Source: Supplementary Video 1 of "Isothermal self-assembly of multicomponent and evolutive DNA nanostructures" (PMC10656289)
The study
The authors mix a long single-stranded DNA scaffold (M13) with many short "staple" strands in a magnesium-free buffer containing NaCl, and ask how DNA nanostructures behave at constant temperature, without heating and slow cooling. No cells are involved.

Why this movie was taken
To follow individual DNA origamis in real time. Origamis designed as triangles were prepared without the staples of one side, giving a Λ shape with an unfolded M13 fragment. Cholesterol anchors hold them on a DOPC lipid bilayer on mica. The missing side's staples were added at t = 0. Atomic force microscopy in TAENa buffer (100 mM NaCl, 1 mM EDTA), 26 °C, same position, one scan about every 3 min for 223 min. Colour shows height (bar, -1 to 2 nm; brighter is higher), not fluorescence. White circles mark selected origamis. Scan resolution changed after 41 min; buffer was added at 63, 144 and 161 min, and more staples after 170 min. Clock at top right; scale bar 300 nm.

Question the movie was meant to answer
What happens over time to individual origamis on the surface after the missing staples are added, and does it happen the same way in each?

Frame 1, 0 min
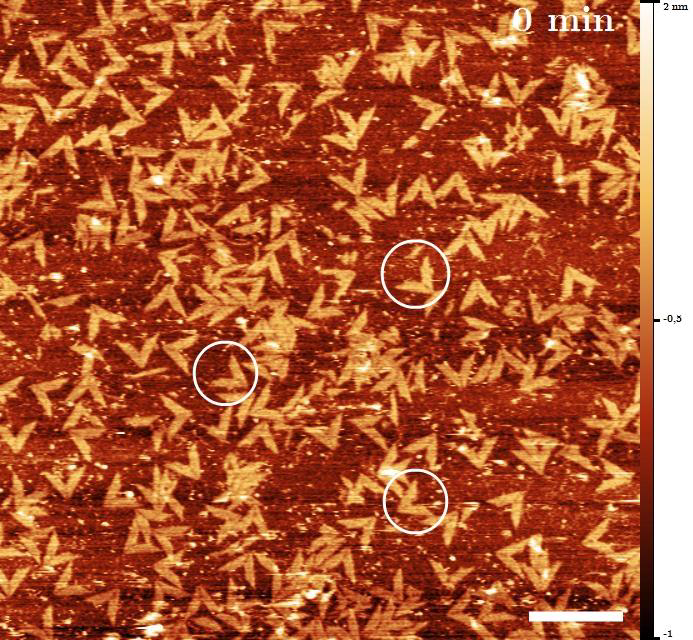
Each origami here is one M13 strand, pinned into shape by short staples that base-pair with distant stretches of it and draw them together. Sodium screens the repulsion between neighbouring helices, a job usually given to magnesium. Without the staples for one side, two arms have folded and the rest of the scaffold, probably about a third, should remain a flexible single-stranded coil. Cholesterol anchors hold the DNA on the DOPC bilayer, which is fluid at 26 °C, so the origamis may still slide and rotate while the probe tracks them.

The added staples must find that coil and fold it into a third side joining the two free arm ends. The experiment asks whether this happens at constant temperature beside an already folded structure, and whether every origami takes the same route.

At the start nearly all isolated origamis are open: two flat arms, each roughly 120 nm long, meet at one vertex. The opening angle varies, which suggests a flexible joint. The missing scaffold is not resolved as a side, as expected for a thin, mobile coil; some small specks could be loose DNA. Many origamis touch or overlap in clusters, which may hinder closure. A few outlines already look closed, but overlapping neighbours could mimic that. The three circled origamis appear unclosed.

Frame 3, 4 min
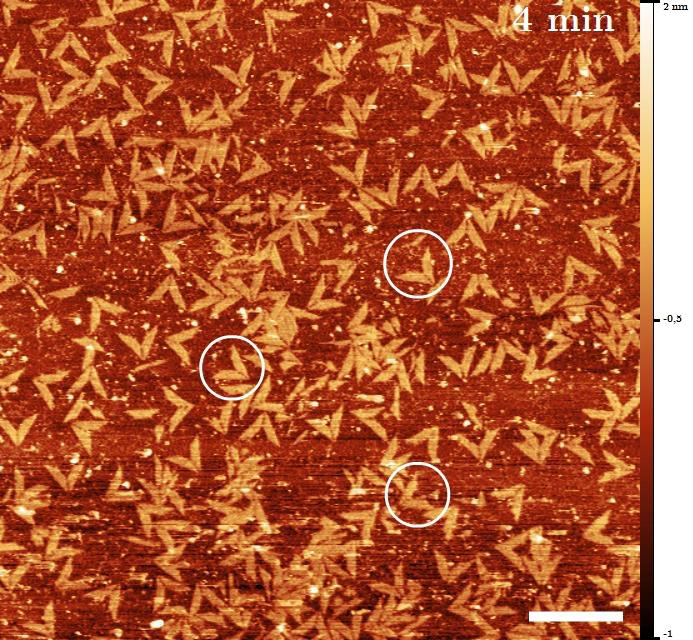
The third side has not visibly formed in the first four minutes: all three circled origamis still show two arms and an open gap, as do nearly all of the isolated ones. Staples this short should diffuse to the surface and begin pairing with the exposed scaffold within minutes, so the slow part is probably folding. Many staples must bind the same coil, and each must bring two distant stretches together before a stiff, flat side can exist. Slow mixing after the addition could also delay it, and the first short duplexes would be too thin or mobile for the probe to resolve.

The anchored origamis move only modestly. Many neighbouring pairs keep their positions and opening angles, while some in the crowded clusters shift or reorient, and one previously bare patch now holds an origami that slid in or landed. This mobility looks limited enough to follow individuals. The scattered specks change from scan to scan, and I cannot tell whether they are staples, loose DNA or something else.

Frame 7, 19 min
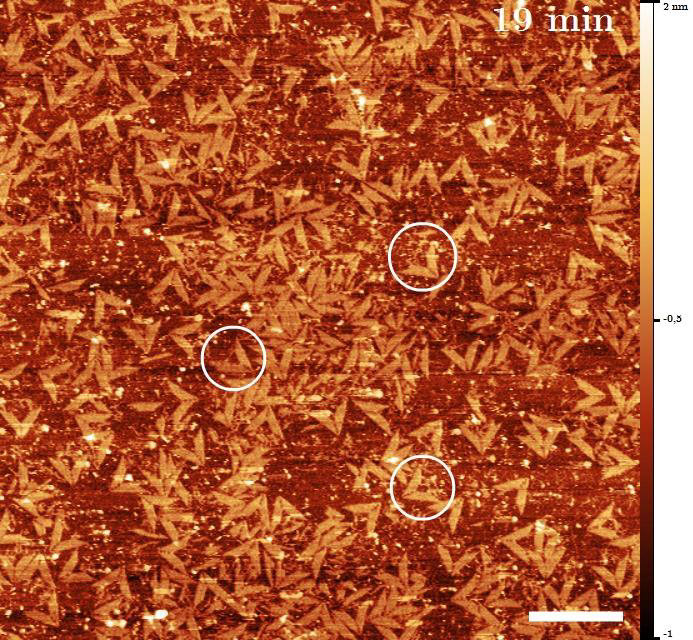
Most origamis are still open Λs at 19 min, so third-side folding is slow, but the DNA around the arms has changed. From about 9 min, short threads and granules become more abundant between and beside the arms, including in the gap of the upper circled origami. Staples may be turning parts of the floppy scaffold into duplex segments stiff enough for the probe to resolve, without yet packing them into a side. Excess staples or loose DNA settling on the bilayer, or altered tip contact, could look similar.

The lower circled origami is furthest along: by 17–19 min threads and knots span its opening and fence off a small dark pocket next to the vertex, which looks like the first scaffold of a third side. In the left one a single faint thread crosses the opening between the inner edges of its two arms, too thin to be a folded side. The upper has no edge across its gap.

DNA now covers about 40% of the surface, against a third at the start. Some of that is threads, but origamis have also landed from solution or slid in. Many isolated ones barely moved, so crowding does not prevent tracking them.

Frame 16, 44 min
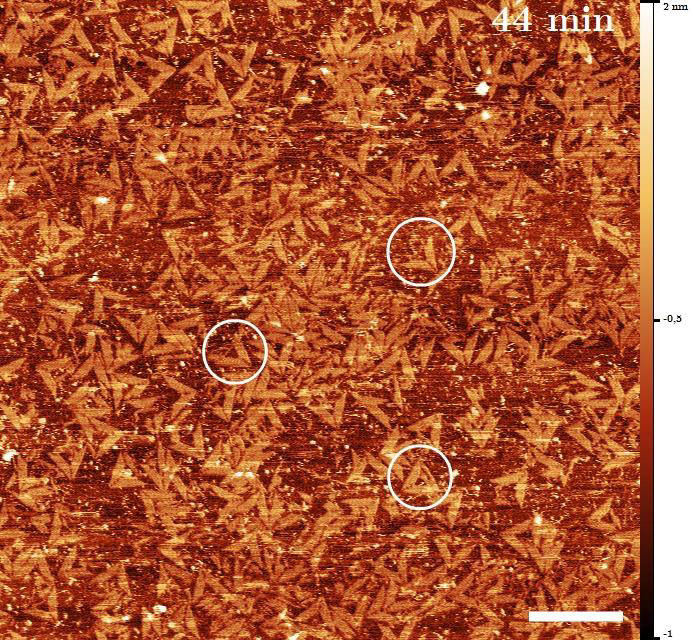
The lower circled origami has built its third side: by 44 min three arms enclose a small central hole where an open Λ lay at the start. The threads across its opening thicken first at the free end of one arm, where a hook of packed DNA stands from 24–26 min, while a thin strand reaches on toward the other arm; by 44 min the strand has become a continuous though still narrow side. The side therefore seems to grow from one corner over tens of minutes. Probably each staple that draws two scaffold stretches together shortens the remaining loops and helps the next ones bind. A neighbour sliding into the gap could look similar, but the shape stays in register with the same two arms.

The other two lag. In the left one the single thread keeps crossing the opening in the same place, so part of its scaffold has probably been paired and pulled taut, but it has not widened into a side. The upper one keeps two arms with granular material between them. Given the same staples and temperature, this spread suggests chance in early binding, or local misfolding and crowding. Most isolated origamis remain open, and noisier scans make crowded clusters unreliable.

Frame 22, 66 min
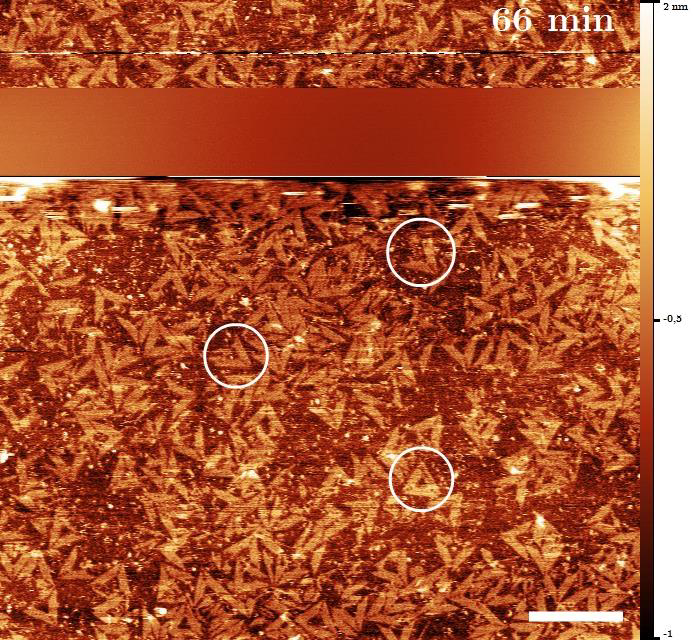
The lower circled origami holds its third side through the whole interval: three arms enclose the same small hole in scan after scan, and still do after buffer was added at 63 min. The side also widens from a thin edge at 44 min to nearly an arm's width by 56–59 min, as expected if staples go on packing its helices after the gap is bridged. This persistence supports a side folded from its own scaffold rather than a neighbour resting in the gap. Once many staples bridge the coil, they probably hold one another in place.

The upper origami remains open. Threads and granules stay in the gap between its two arms without consolidating into a side, which suggests scaffold that is partly duplexed but not packed; adsorbed loose DNA could look alike. In the left one a thin edge still crosses the opening and screens off a dark pocket, with other strands fanning out from it, so pairing has begun but no solid side exists.

Most neighbours keep their places across the buffer addition, so the bilayer and its anchors survived it. The featureless band is lost probe contact, not lost DNA. Most isolated origamis still look open, so closure remains slow and uneven.

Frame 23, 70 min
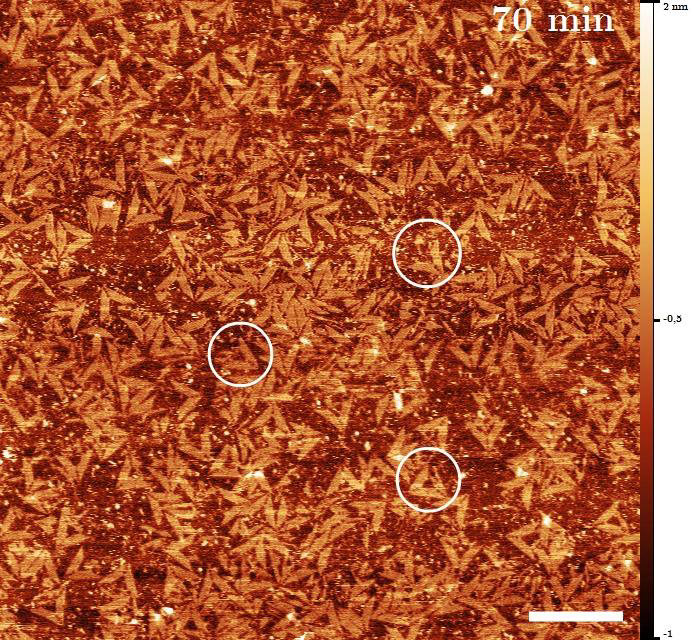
No circled origami visibly changes its folding state in these four minutes, which fits a process that takes tens of minutes in each molecule. The lower one keeps its three sides and central hole. The upper one still has two arms meeting at one vertex, with a granular clump in the gap rather than a flat side, so its remaining scaffold is probably partly paired but not packed. The left one keeps the edge across its opening, fainter than its two arms, so I would call it bridged but not closed.

With probe contact restored, the previously unreadable band again shows densely packed, intact arms, many in open Λs. Buffer addition therefore did not strip the cholesterol-anchored DNA or melt its folded sides. A few uncircled neighbours enclose holes in both scans, suggesting that the lower origami is not the only closed one, although overlap could mimic some of these. The small common shift of the circled origamis is drift, not migration.

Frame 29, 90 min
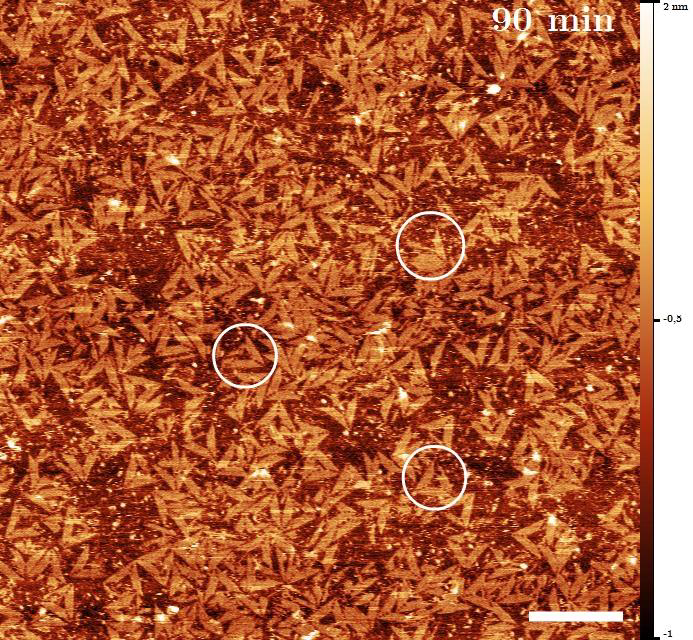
The upper origami gains a partner rather than a third side. Just below it another origami has moved in by 73 min, and at 76 min one arm of that neighbour lies flush along the outer edge of the upper origami's lower arm. Together they form a lens-shaped patch about 58 nm wide, twice the single arm's 28 nm, with a dark seam down the middle and the neighbour's other DNA hanging below. The pair stays docked to 90 min. Origamis are known to slide on DOPC bilayers and meet side by side (PMC4560778), so lateral diffusion in this crowded layer explains the docking. The upper one's own opening still holds only thin strands, so its folding has not visibly advanced.

The left origami has progressed. The thin edge across its opening thickens from about 66–70 min, and a small dark hole lies behind it in nearly every scan. The material is still lower than the folded arms and ends in loose strips, and it meets one arm short of its tip. More of the scaffold is probably stapled, but not in the tip-to-tip position of a finished side.

The lower one keeps its triangle and hole, though its new side is still thin at one corner. Many isolated neighbours remain open.

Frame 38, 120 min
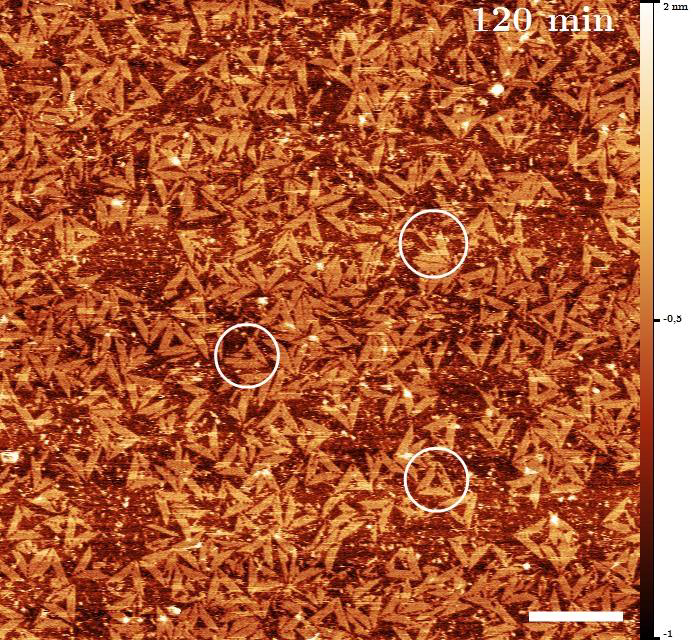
The upper origami may have begun to fold its third side. The lens-shaped patch still consists of its own lower arm and the docked neighbour's arm, with the seam visible, so the news is inside the opening: faint strands there gather into a straight oblique strip, clearest at 120 min. Its outer end points away from the other arm, with some 90 nm between the tips. A strip this straight suggests scaffold stapled into a narrow bundle but not yet attached at its far end; loose DNA lying there remains possible.

The left origami stays in its half-built state. A stub on one arm and two or three finger-like strips along the other enclose a small hole scan after scan, but the strips splay outward past the arm and the side does not run from tip to tip. Pieces of the side have probably folded without joining in the right register, which would need some staples to let go before it could improve.

The lower one keeps its hole, sharp again at 120 min, so occasional blurring is tip noise. Some uncircled neighbours also enclose holes across several scans; one in the sparse area to the right of the upper origami shows a flickering third edge between two steady arms. Many others remain open Λs.

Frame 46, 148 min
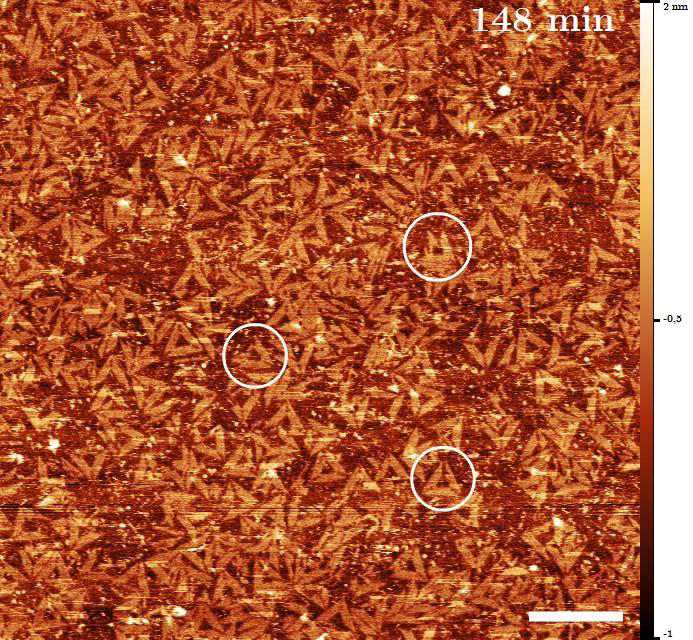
The upper origami now has a third arm. The oblique strip in its opening grows broader through 124–137 min while still leaning away. Between 137 and 141 min the opening clears to a dark gap and the strip stands upright; by 144–148 min it forms a steep arm rising from the base beside the original one, with tips about 40–45 nm apart. The side thus appears to fold largely as a free-standing bundle and then swing toward the last corner. One of its ends probably became stapled to the base arm in that step, which would set its direction. It is not yet a triangle, since the tip corner is unjoined. The base keeps its seam and the neighbour docked beneath it, so that neighbour has not become the third side. Another origami sliding in could look similar, but the strip grew in the opening over several scans.

The lower origami keeps its three sides. The left one keeps its enclosed hole but also its loose strips, so it is bridged rather than properly closed; the flatter contrast at 148 min is probably altered tip contact after the 144 min buffer addition. Many neighbours hold their places and shapes, so the upper origami's change looks local rather than a response of the whole surface.

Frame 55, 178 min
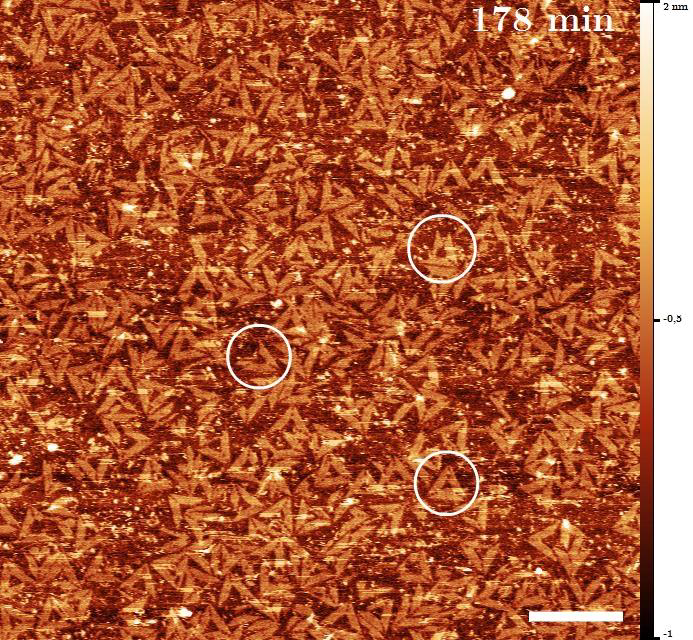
The upper origami waits with one corner unjoined. Its new third arm and the original one rise from the base around a dark hole, but their tips stay about 30–45 nm apart from 148 to 178 min, leaning closer in some scans without meeting. Folding the side and joining its last corner are therefore separate steps. Probably the final staples that link the two tips are missing or mispaired, so the tips fluctuate within reach of each other. The broad base is still its own arm plus the docked neighbour's, seam included.

The lower origami stays closed through the 161 min buffer addition and the fresh staples after 170 min. Its third side, earlier thin near one corner, now looks as full as the two original arms along its whole length, suggesting that late staples kept filling in after closure.

The left origami moves the other way. Its enclosed hole is seen until about 171 min, then the stub bridging to the upper arm fades at 175–178 min while the loose strips along the other arm remain. Noise is strong here, so reopening is only suspected.

No wave of closures follows the extra staples, though under ten minutes is too short to rule out a staple shortage.

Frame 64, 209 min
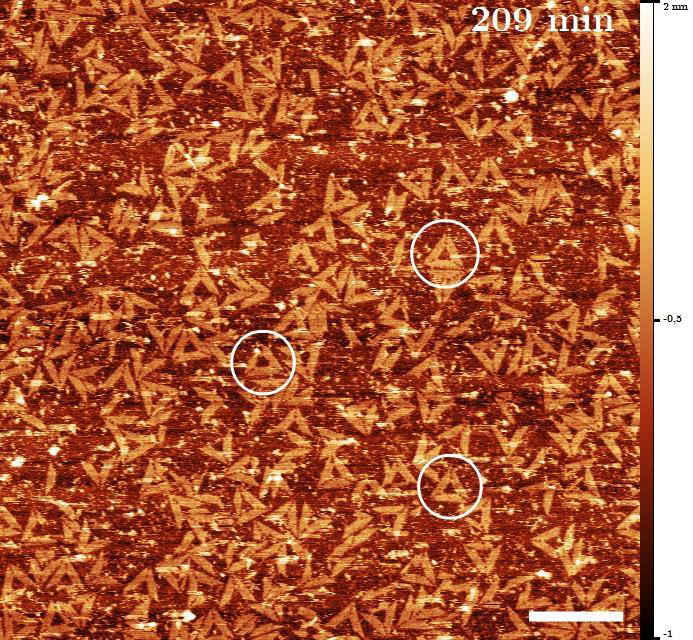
The upper origami closes its last corner. At 181 min the tips of its new and original arms still stand apart; by 185 min they meet, and the shape then holds, with three arms around a central hole through 209 min. The corner closes within one scan, as expected if a few linking staples bind cooperatively once the tips are within reach. The neighbour stays docked along the base, so docking does not prevent completion.

The left origami refolds. From 178 to 199 min two arms frame an open gap in most scans, with the stub on the upper arm gone and loose strips still lying beside the other. By 202 min, one scan later, a full-width side runs from tip to tip around a sharp hole and stays. Its half-built side therefore probably came apart before the scaffold could fold in the right register. A closed origami replacing it is unlikely, because the two arms keep their place. The lower one stays closed, so all three are now triangles by unequal routes.

Both late closures follow the fresh staples added after 170 min, which may have helped, but two molecules cannot show cause. Neighbours also thin out, with DNA coverage falling from about 45% to 41% and bare bilayer opening near the centre, probably through detachment or tip sweeping. Many remaining neighbours are still open.

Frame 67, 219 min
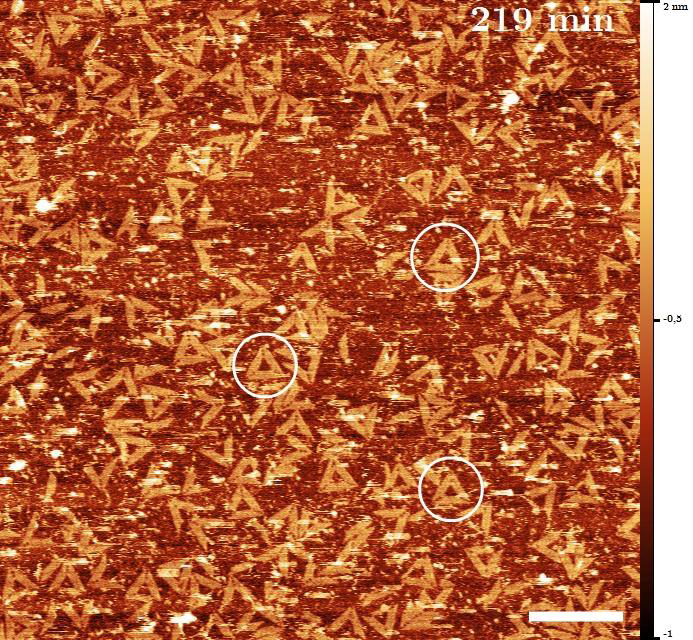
All three circled origamis hold as triangles through these ten minutes, with three sides around a central hole in every scan. In the left one the new side is as full as the two original arms and runs from tip to tip, unlike the splayed strips it carried before. This suggests a more fully and correctly stapled side, though it has persisted for only about 17 minutes. The upper one's last corner stays joined, as expected if its staples now hold one another in place, and the neighbour remains docked along its base.

The main change is the loss of whole neighbours, which widens the bare bilayer above the left origami. An open Λ there appears cut off along a scan line at 215 min and is gone by 219 min, so it probably moved during the scan. A nearby triangle-like origami also disappears. Tip sweeping, lateral sliding or anchor release could explain this; unfolding seems less likely because remaining arms stay intact. Such losses make the surviving closed fraction an unreliable measure of folding yield.

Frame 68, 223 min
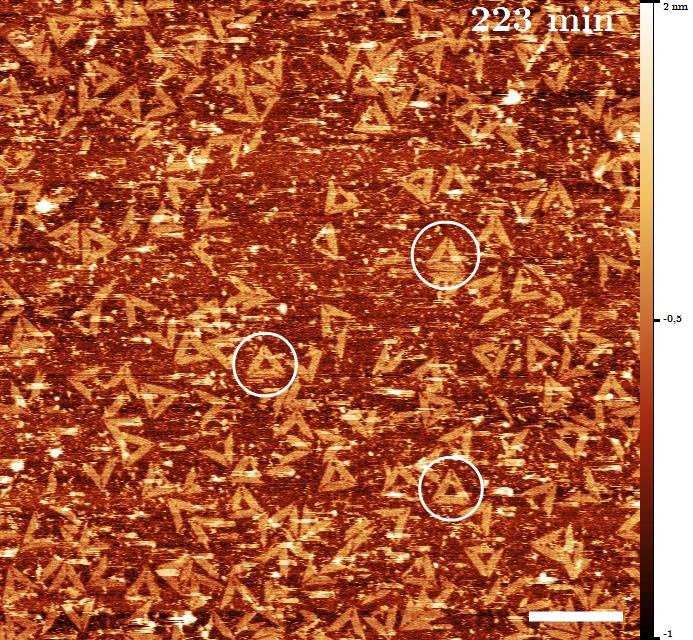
All three circled origamis end as triangles, each still with three sides around a central hole at 223 min, so the completed sides hold through the last scan. The left one has kept its tip-to-tip side for only about 20 minutes, so its stability is the least tested.

The change is again among the neighbours. Beside the upper-left bare bilayer, a tangle of overlapping arms gives way to a separate three-sided origami and a smaller fragment-like shape, while the open Λ below it and the cluster next to the left circled origami are replaced by differently placed shapes. One scan is too short to follow these moves, but sliding or tip-driven displacement of anchored origamis is likelier than new folding.

Overall, the missing side can fold at 26 °C in sodium without magnesium, but asynchronously: early in the lower origami, which grew its side from one corner; late in the upper, which built a free-standing third arm and then joined its tip; and in the left only after a half-built, splayed side came apart and refolded. Roughly twenty triangles with a clear hole can be picked out across the field, so closure is not confined to the circled ones. Many neighbours remain open, and the circled molecules were selected, so they show possible routes rather than a yield.

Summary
Each origami is one M13 strand held in shape by staples, with sodium screening the repulsion between helices. Two sides begin folded; the third is a flexible coil that added staples must pair with and pack. At 0 min the three circled origamis and most isolated ones are open Λs. Threads and granules appear around the arms from about 9 min, possibly partly paired scaffold, though loose DNA could look similar. The lower origami starts its third side by 17–19 min, thickens it from one arm end, encloses a hole by 44 min and keeps filling it in. The left one is crossed by a thin thread from about 17 min, carries a splayed, half-built side around a small hole from about 70–80 min to 171 min, shows an open gap at 178–199 min, and has a full tip-to-tip side from 202 min. A neighbour docks along the upper one's lower arm at 73–76 min. A strip then grows inside the upper one's opening from about 114–120 min, swings upright between 137 and 141 min, and joins at its tip by 185 min. All three are triangles at 223 min. DNA coverage rises from about a third of the surface to 48% by 59 min, then falls from about 45% at 178 min to 35% at 223 min.

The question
Partly answered. Individual origamis can gain their missing side on the bilayer at 26 °C without magnesium, and they do not do so in the same way. The lower one grows its side early and keeps it (0, 44 and 223 min). The upper one builds a nearly complete third arm and only later joins the last corner (120, 148, 178 and 223 min). The left one first makes a badly placed side, loses it and refolds correctly (90, 178, 209 and 223 min). All three closures are clear; the left one's loss of its first side is less certain because those scans are noisy. The movie cannot show which staples bind, and three selected molecules give no yield, although roughly twenty triangles are recognisable in the last scan. Fresh staples and thinning neighbours also complicate the late closures.

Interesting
1. The left origami's first side was enclosed but wrong: loose strips splayed past one arm and it met the other short of its tip. It opened within about ten minutes of the fresh staples and was replaced, between 199 and 202 min, by a full side. Fresh staples may displace mispaired ones, but one molecule cannot show this. The change is clear, the mechanism is a guess; withholding the fresh staples, or labelling the two lots differently, would test it.

2. In the upper origami folding the side and closing the corner are separate steps: the new arm stood with its tip 30–45 nm from its partner for about 40 min, then joined within one scan. Leaving out only the corner staples should freeze this state, and adding them should close it quickly.

3. The patch on the upper origami is two arms side by side, about 58 nm wide with a seam, not misfolded scaffold. Whether docking slowed folding or steadied the base is unknown; comparing closure times of docked and isolated origamis would tell.

4. Coverage falls after 178 min, and clear triangles are easier to find among the remaining origamis. Open origamis may be lost preferentially, more may have folded, or sparser packing may simply reveal them. Blind tracking of every origami, compared with unscanned areas and no-staple controls, would separate these.

